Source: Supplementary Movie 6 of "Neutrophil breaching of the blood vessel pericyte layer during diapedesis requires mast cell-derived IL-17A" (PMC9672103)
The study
The authors use confocal intravital microscopy of the cremaster muscle in anaesthetised mice to follow neutrophils crossing the walls of inflamed venules, and test whether perivascular mast cells play a part.

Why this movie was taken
It shows a post-capillary venule in a mouse genetically lacking connective-tissue mast cells (Mcpt5-Cre+-RDTA; LysM-EGFP-ki; α-SMA-RFPcherry-Tg), about 2 h after local TNF (300 ng) to cause inflammation. Green: GFP-bright neutrophils. Blue: endothelial cell junctions (injected anti-CD31). Magenta: pericytes and smooth muscle cells (RFP). An anti-CD117 antibody for mast cells was also injected. Tissue macrophages can be dimly green and take up the antibodies. White ovals mark sites of transendothelial migration (TEM, crossing the endothelium); yellow ovals mark sites of transpericyte migration (TPM, crossing the pericyte layer). The supplement describes luminal and interstitial views. The printed clock reads 0:01:00 in the first usable frame and 0:34:00 in the last (apparently h:min:s). Scale bar 20 µm.

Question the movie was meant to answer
Without mast cells, where and how often do neutrophils cross the endothelium and the pericyte layer, and how are the two sets of sites arranged along the venule?

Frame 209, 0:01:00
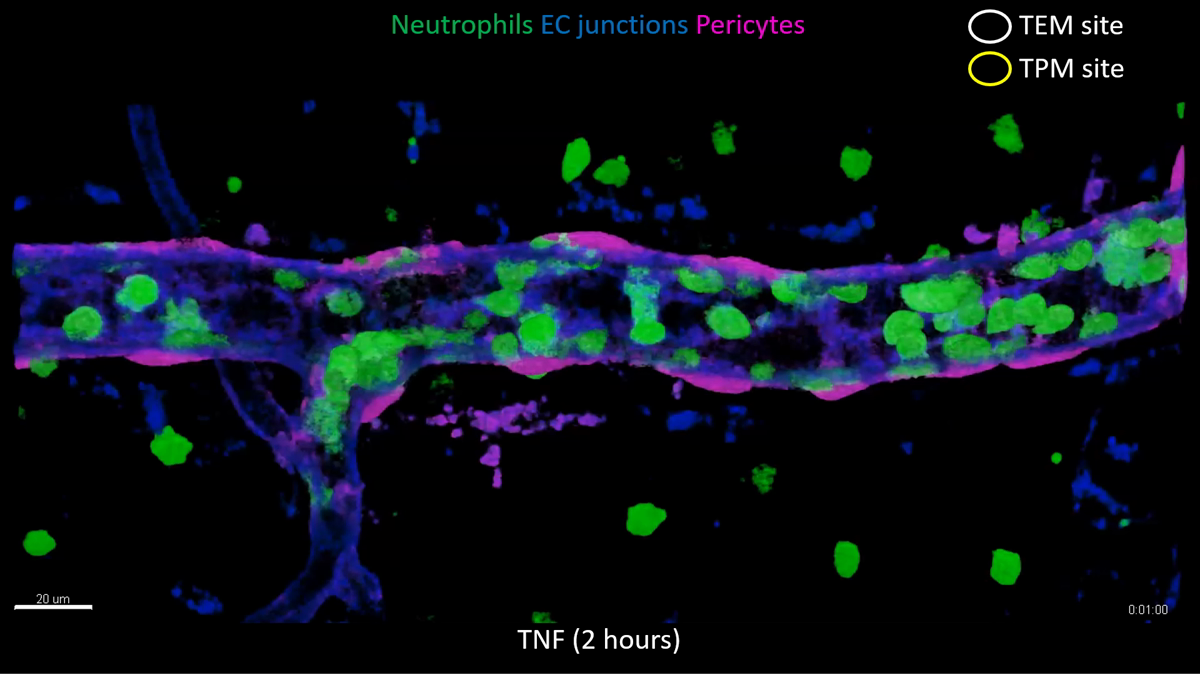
A post-capillary venule is the main exit point for neutrophils in inflamed muscle. Its wall has an inner endothelium, whose junctions are marked by CD31, and an outer, incomplete sleeve of RFP-labelled pericytes on a shared basement membrane. In other work, TNF makes the endothelium display selectins, ICAM-1 and chemokines, so neutrophils roll, arrest and crawl to a junction. They cross it (TEM), often crawl beneath the endothelium along pericytes, then leave through a gap between them (TPM). Mast cells beside venules could supply cues that bias where these steps happen. This mouse lacks them, so the movie tests whether exit sites change in number or arrangement.

About 2 h after TNF, recruitment is well under way. Dozens of GFP-bright neutrophils occupy the venule, many apparently held against its wall. They are unevenly spread, crowding at the mouth of a side branch and along one end, perhaps where adhesion or flow favours arrest. Several lie in the surrounding tissue, so some have probably already emigrated, although one image cannot show where they crossed. CD31-positive patches outside the vessel may be macrophages that took up antibody. No crossing site is marked yet, so this frame is the baseline.

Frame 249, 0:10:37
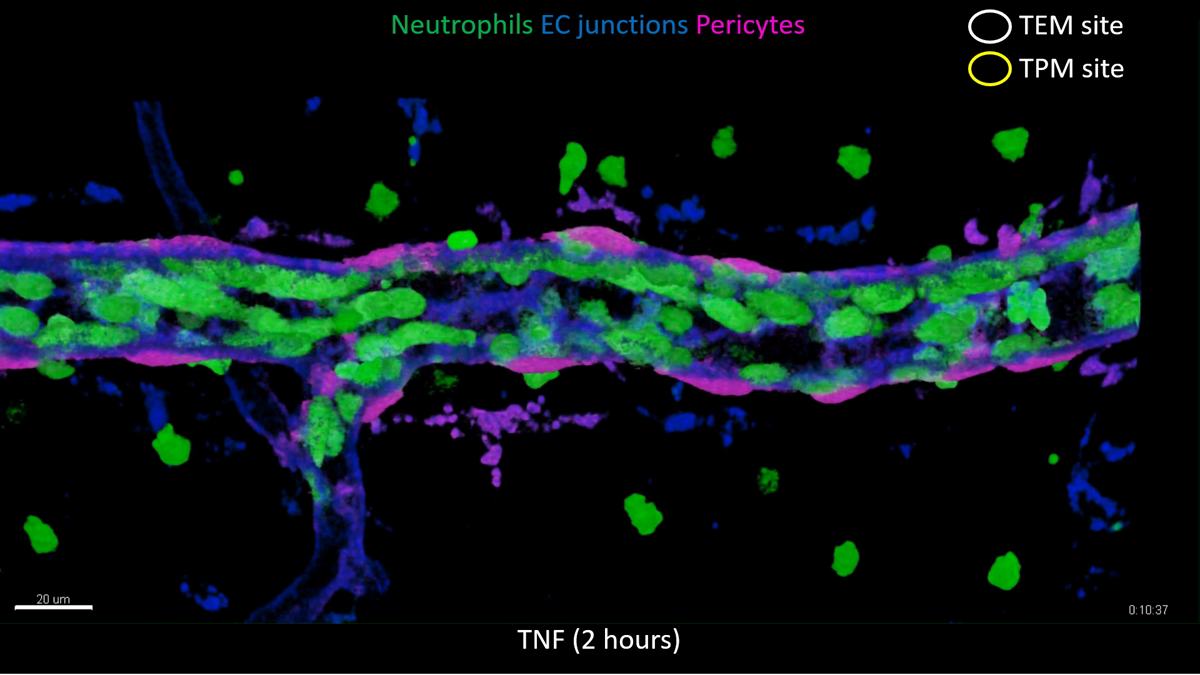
One neutrophil probably leaves the venule completely within minutes. At 0:02:29 it shows only as GFP within the RFP-rich pericyte layer of the wall opposite the side branch. It protrudes by 0:04:42, stretches outward by 0:07:39 and lies free in the tissue, about 10 µm from the wall, at 0:08:24. This fits passage through a pericyte gap with prompt release, although a cell rising from another depth could look similar, and no oval marks it. Farther along that wall, a second neutrophil emerges as a speck by 0:08:24 and is a rounded body on the outer face at 0:10:37. On the branch-side wall before the branch, a small bulb appears by 0:07:39.

Inside, the share of the vessel covered by neutrophils rises from about a quarter to two-fifths, so arrest outpaces detachment and exit. Elongated neutrophils now line stretches on both sides of the branch, fitting polarised cells crawling on ICAM-1 through their β2 integrins, although movement during each scan could stretch some. Far-end crowding builds until 0:07:39 and then loosens, while the branch-mouth group thins and refills, so the early clusters were shifting gatherings. Most other tissue neutrophils barely move. Without connective-tissue mast cells, neutrophils still accumulate strongly on the wall.

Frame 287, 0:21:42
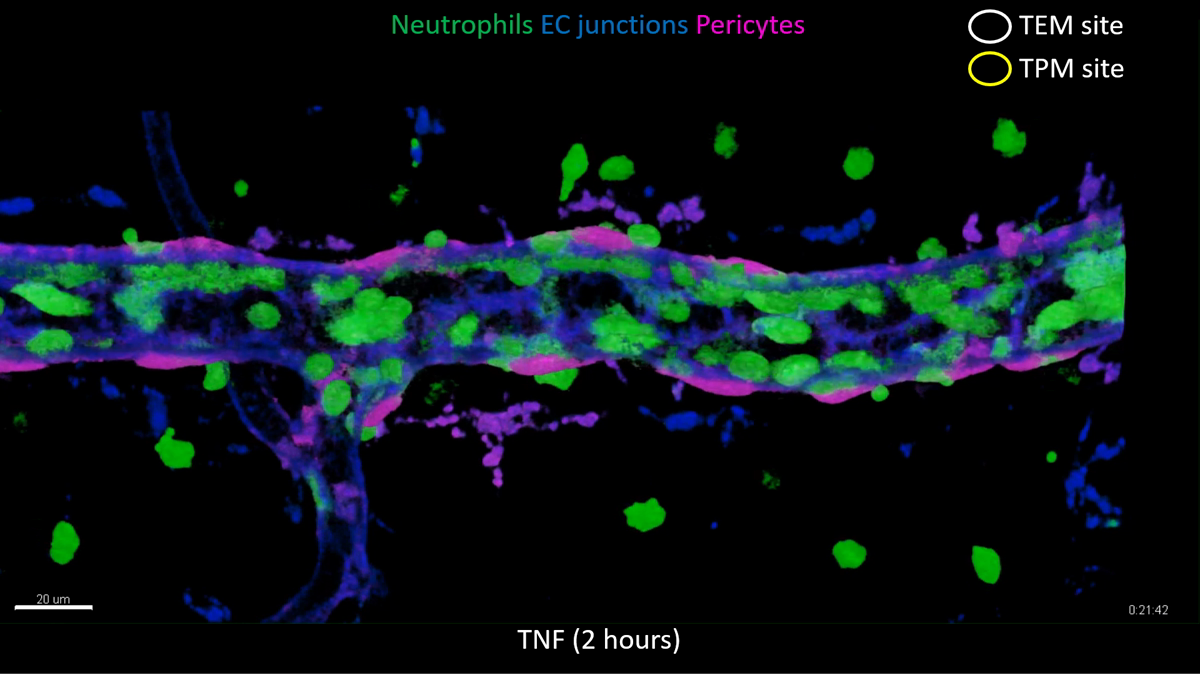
Neutrophils are now working through the pericyte layer at several separate points. On the wall opposite the side branch, a neutrophil shows as a speck at the far edge of a large pericyte at 0:12:05, is a rounded body outside by 0:15:03, and then stays there. Before the branch on the same wall, a flattened neutrophil appears at a pericyte edge about halfway through the interval and pushes out a small bulb while its body remains in the wall, a shape that fits a cell squeezing through a narrow gap (TPM). Across the vessel, a neutrophil that barely showed beneath a pericyte edge bulges out by 0:14:18 but stays attached, and another emerges beside the pericyte at the branch mouth. Breaching takes minutes, but unlike the cell that entered the tissue earlier, these are not released, perhaps because integrins or basement membrane hold them.

The neutrophil that rounded up outside at 0:10:37 comes and goes near its pericyte, and the one already in the tissue fades by 0:21:42, so some cells probably pass out of the imaged depth.

Inside the vessel, neutrophils peak near 0:13:34 and are sparser by the end, especially before the branch. So few exits cannot account for this; detachment or crawling away probably contributes. No ovals mark these events, and endothelial crossings remain unresolved.

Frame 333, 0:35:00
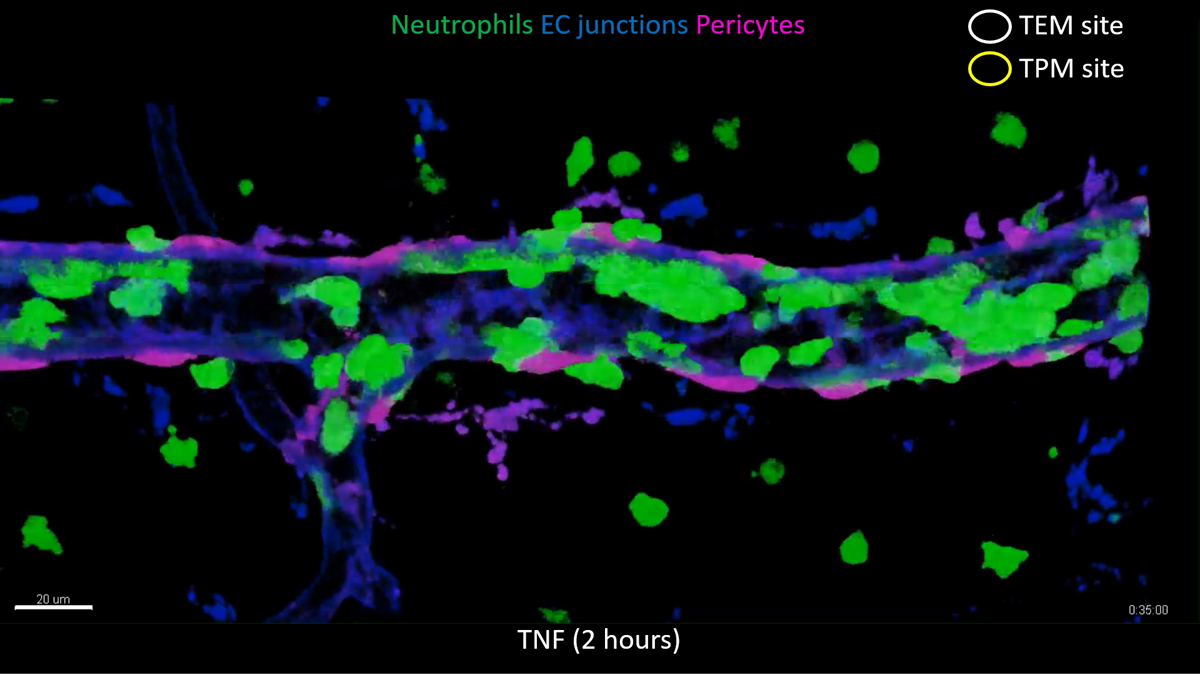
Exit through the pericyte layer continues at scattered points but stays slow to complete. On the wall opposite the side branch, a neutrophil lies flattened at the near edge of the large pericyte at 0:22:26 and bulges out by 0:23:11. Its wall part shrinks until about 0:29 and then refills, so at 0:35:00 the cell there may have slid back or been joined by a follower. The neutrophil that emerged earlier at the same pericyte's far edge is still outside, so this pericyte is flanked by two slow exits at once. Before the branch on that wall, the small bulb swells while staying attached. On the branch side, the neutrophil at one pericyte edge enlarges outward without clearly leaving. Farther along, a small bulb shrinks by 0:28:21, returns as a thin process at 0:29:05–0:31:18 and is barely visible by 0:35:00, suggesting repeated probing, though it may move in and out of the imaged volume.

Inside the vessel, neutrophils thin out, then gather into two large clusters by 0:35:00, so the earlier decline was a fluctuation. The abrupt clustering favours arriving cells or captured neighbours over local crawling, although the brighter final image exaggerates merging. One tissue neutrophil extends protrusions, so some emigrated cells remain motile. No ovals appear, and endothelial crossings remain unresolved.

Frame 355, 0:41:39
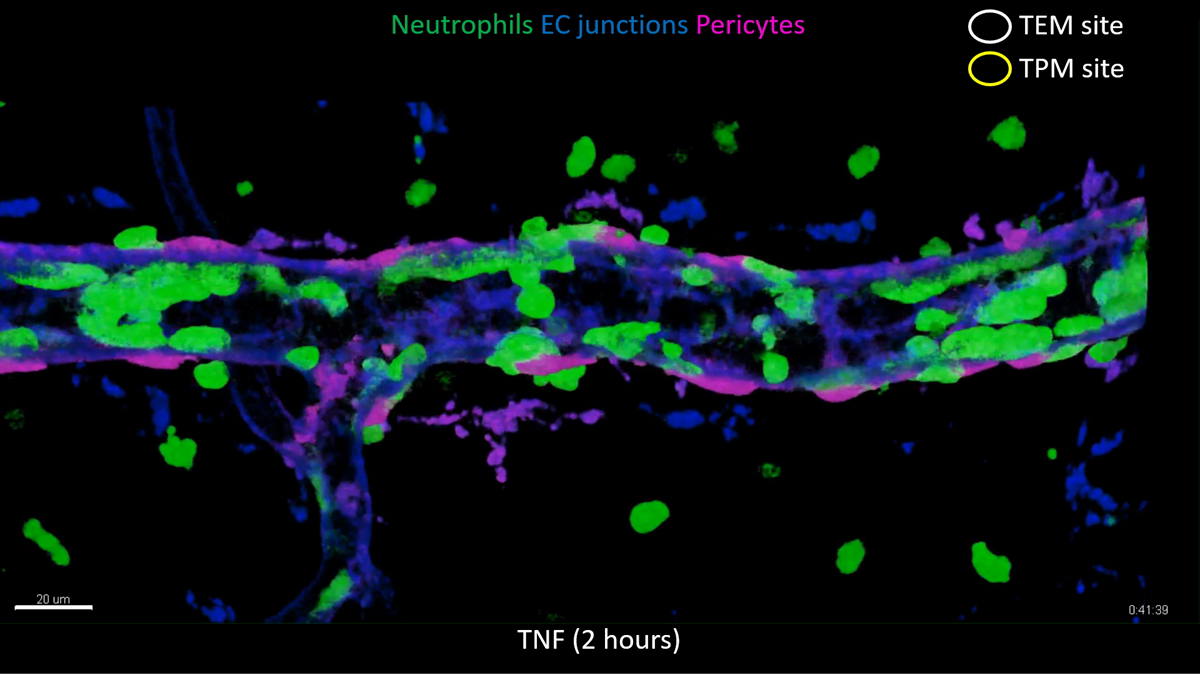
Neutrophil adhesion is turning over within minutes while exit stays slow. The two large clusters separate into elongated single cells by 0:36:29, too fast for mass emigration; they were probably cells briefly packed or blurred together, which weakens the earlier case for abrupt arrival or capture. A new gathering then forms before the side branch and persists to 0:41:39, while a stretch beyond the branch clears.

On the branch-side wall beyond the branch, at the site that was probed before, a thin neutrophil process emerges beside a pericyte at 0:37:13, is longest at 0:38:42 and has shrunk to a speck by 0:41:39. It probably probed the gap and withdrew, although a shed fragment is possible. At the branch mouth, the bulb that first emerged around 0:15 and was largest near 0:25–0:32 has shrunk but still lies outside the pericyte, so that cell is lingering or partly withdrawn. Opposite, neutrophils still bulge around the same pericyte; the one at its far edge has rounded up but still touches the wall. Repeated use suggests a permissive gap there without mast cells. No ovals appear, and TEM remains unresolved.

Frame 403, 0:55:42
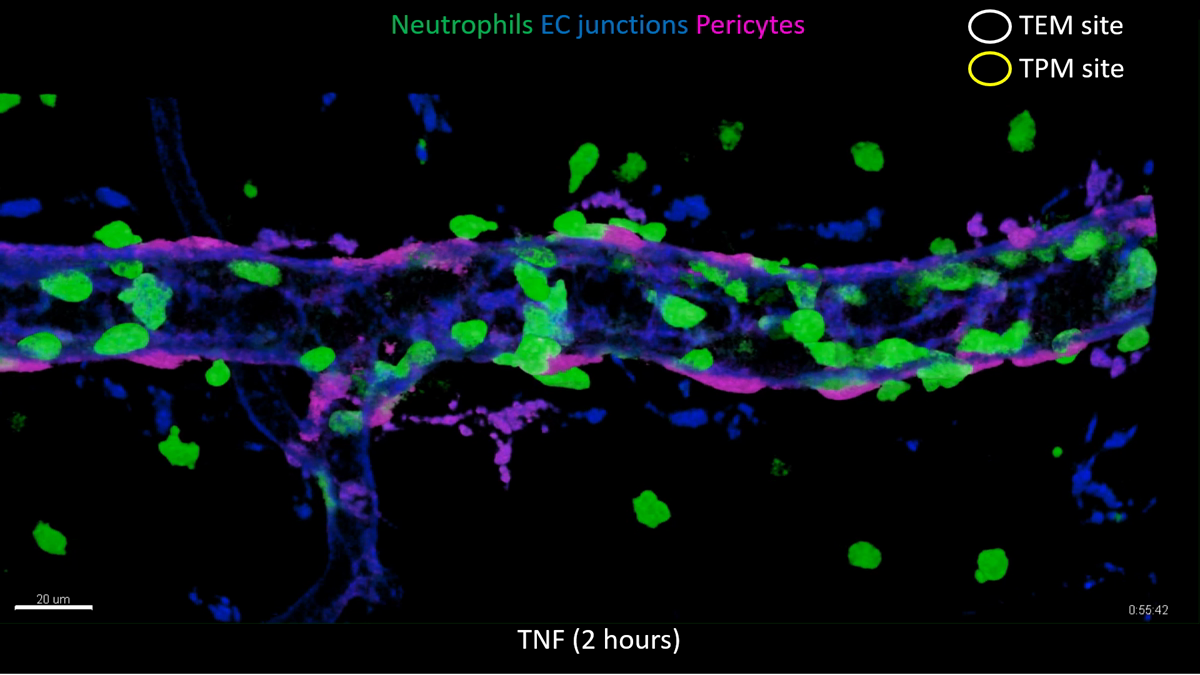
A neutrophil is now completing much of a pericyte crossing. On the branch-side wall, well beyond the branch, only a speck shows outside a pericyte edge at 0:41:39, where a process had probed before. It becomes a bulb by 0:43:52, then swells and elongates to a substantial body still against the wall at 0:55:42. This gradual transfer of volume fits TPM through a narrow gap. A neighbour at the next pericyte gap also bulges farther out, so adjacent gaps are in use. On the opposite wall, a neutrophil probably slides some 15 µm along the outer face, suggesting that lingering cells can crawl there before leaving. The branch-mouth bulb disappears between 0:42:24 and 0:43:08, after more than 25 minutes at the wall and without a visible path into the tissue; it may have withdrawn or left the imaged volume.

Luminal clusters form and break up within minutes, leaving the stretch before the branch sparse. Two groups whose signal blends with CD31 hold position: a cell before the branch that has kept its place since at least 0:10, and a band across the vessel. They may lie in or beneath the endothelium, but TEM is still unproven and no ovals appear.

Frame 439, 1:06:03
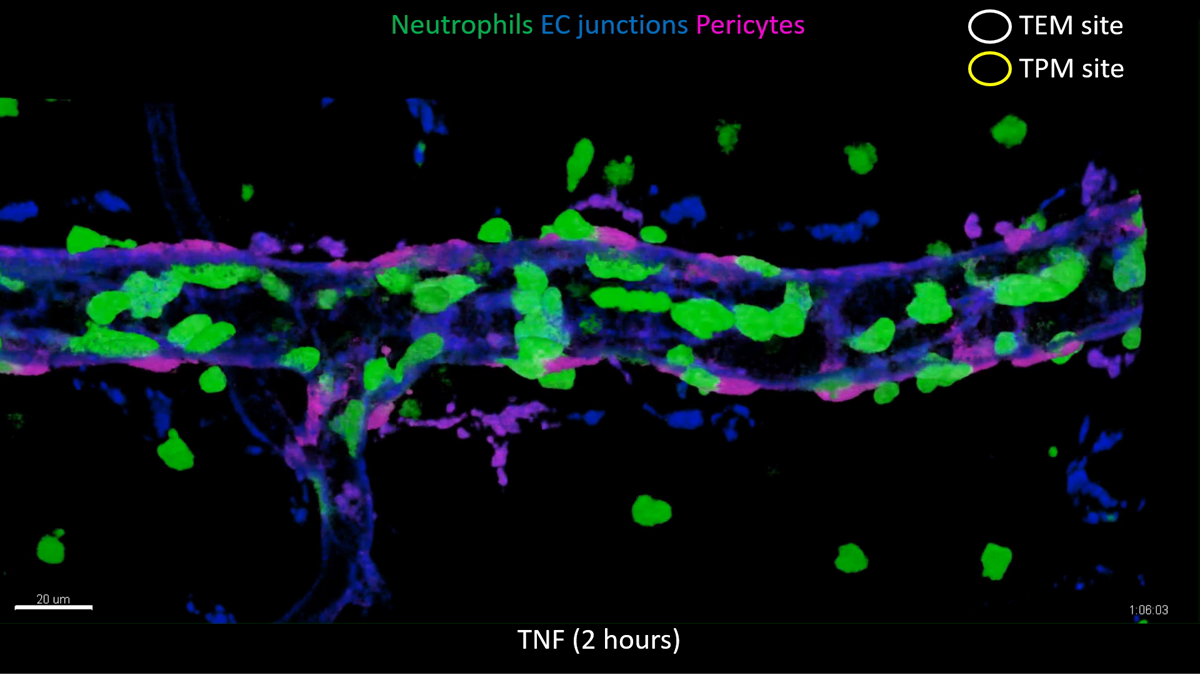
Neutrophils keep exchanging rapidly inside the venule while the cells in its wall advance slowly. Beyond the side branch, luminal neutrophils merge into a broad mass at 0:57:11–0:59:24, separate by 1:00:52 and regroup in new positions by 1:06:03, fitting brief arrest and crawling rather than committed exit. The band across the vessel stays put, which supports firm retention in or under the endothelium; its CD31 overlap could also be superimposed junctions or the neutrophils' own CD31, so TEM remains unproven.

On the wall opposite the branch, a neutrophil becomes prominent at a pericyte edge after 0:57:11 and stays there, flattened along the wall, probably pausing near a gap. Nearby, one outer-face neutrophil shifts about 6 µm and rounds up, and another moves a similar distance the opposite way, supporting abluminal crawling without a shared direction.

The branch-side bulb described at 0:55:42 has not grown or detached, so its crossing has stalled or it lingers outside. No new tissue neutrophil clearly leaves the wall, and no ovals appear.

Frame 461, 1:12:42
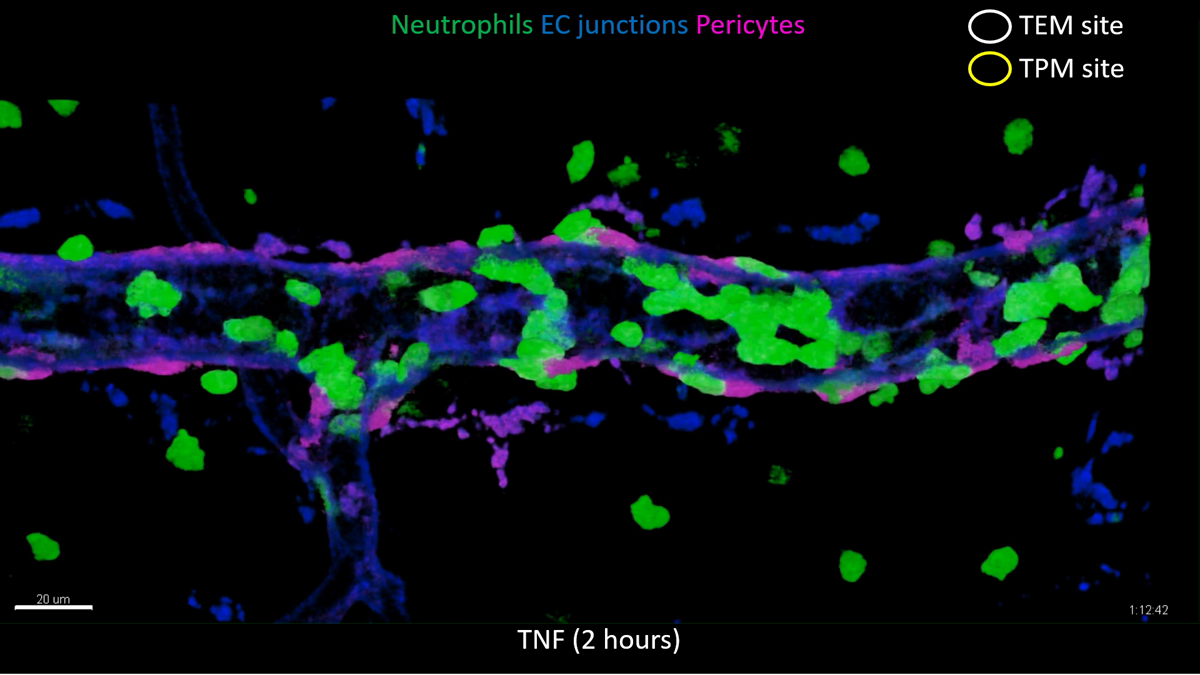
Firmly held and passing neutrophils are now easy to tell apart. Before the side branch, most neighbours clear by 1:09:00, yet one ragged-edged neutrophil whose signal blends with CD31 keeps its place to 1:12:42, as it has for about an hour, and so does the band across the vessel. Both fit strong integrin-mediated arrest or a position within the endothelium, but neither shows a completed TEM. Beyond the branch, a luminal mass loosens by 1:10:29 and a larger one forms by 1:12:42. An elongated neutrophil occupies the branch mouth at 1:07:32 and is gone within a minute, probably carried by flow between the vessels.

On the wall opposite the branch, a small bulb emerges at 1:08:16, shrinks by 1:09:00 and vanishes, perhaps another aborted probe. The neutrophil outside the far edge of the repeatedly used pericyte is rounded until 1:08:16, then fades in place to a faint trace by 1:09:00, with no path into the tissue; it has more probably sunk out of the imaged depth than re-entered the wall. The branch-side bulb changes shape but does not depart, so it is active yet retained. No ovals appear.

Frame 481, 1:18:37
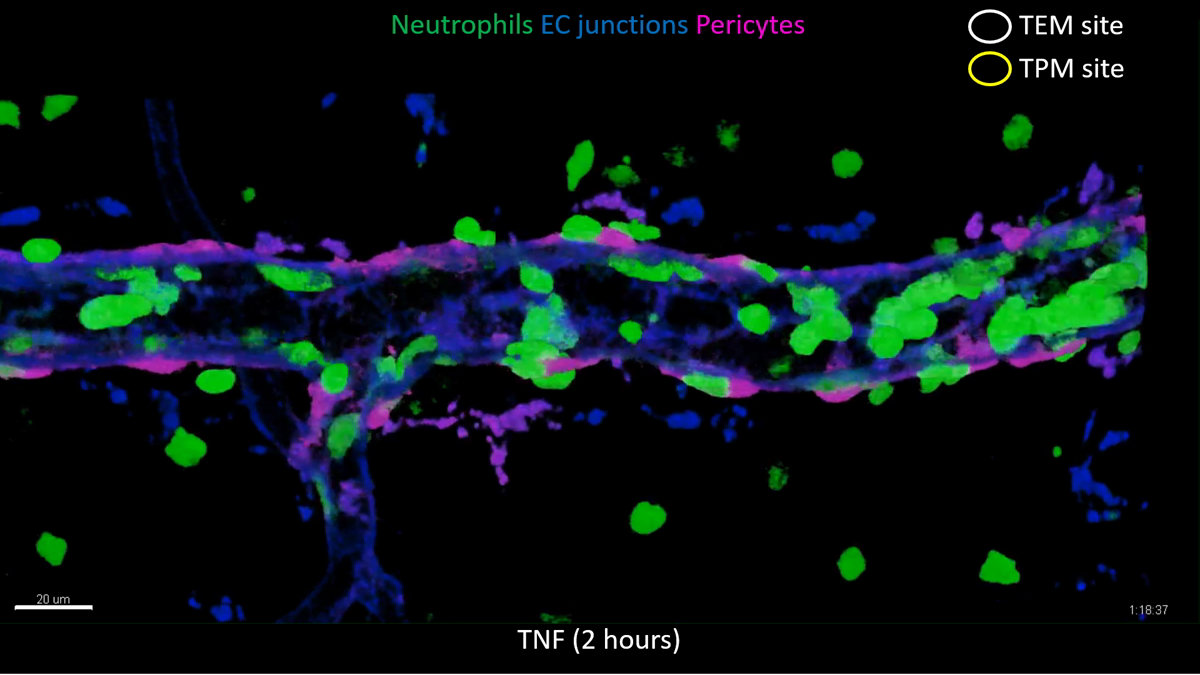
Neutrophils in the lumen turn over within minutes, while those outside the pericytes creep along the vessel instead of leaving it. The mass beyond the branch breaks up by 1:14:11, briefly rebuilds at 1:15:39, then disperses, and long clusters fill the far end by 1:18:37. Such rapid exchange fits weak, reversible adhesion. Elongated neutrophils extend into the side branch at 1:14:11–1:14:55 and mostly clear by 1:15:39, again suggesting transit between vessels. The ragged-edged neutrophil and the band persist as others pass, strengthening the case for firm retention but not proving TEM.

On the wall opposite the branch, an outer-face neutrophil slides about 9 µm, mostly after 1:15:39, and another shifts about 6 µm the same way. A further neutrophil appears by 1:16:24 at the far edge of the repeatedly used pericyte and remains, a possible new TPM or a cell that crawled there. The branch-side bulb extends a slender process at 1:17:08, then retracts it, still attached. No ovals appear.

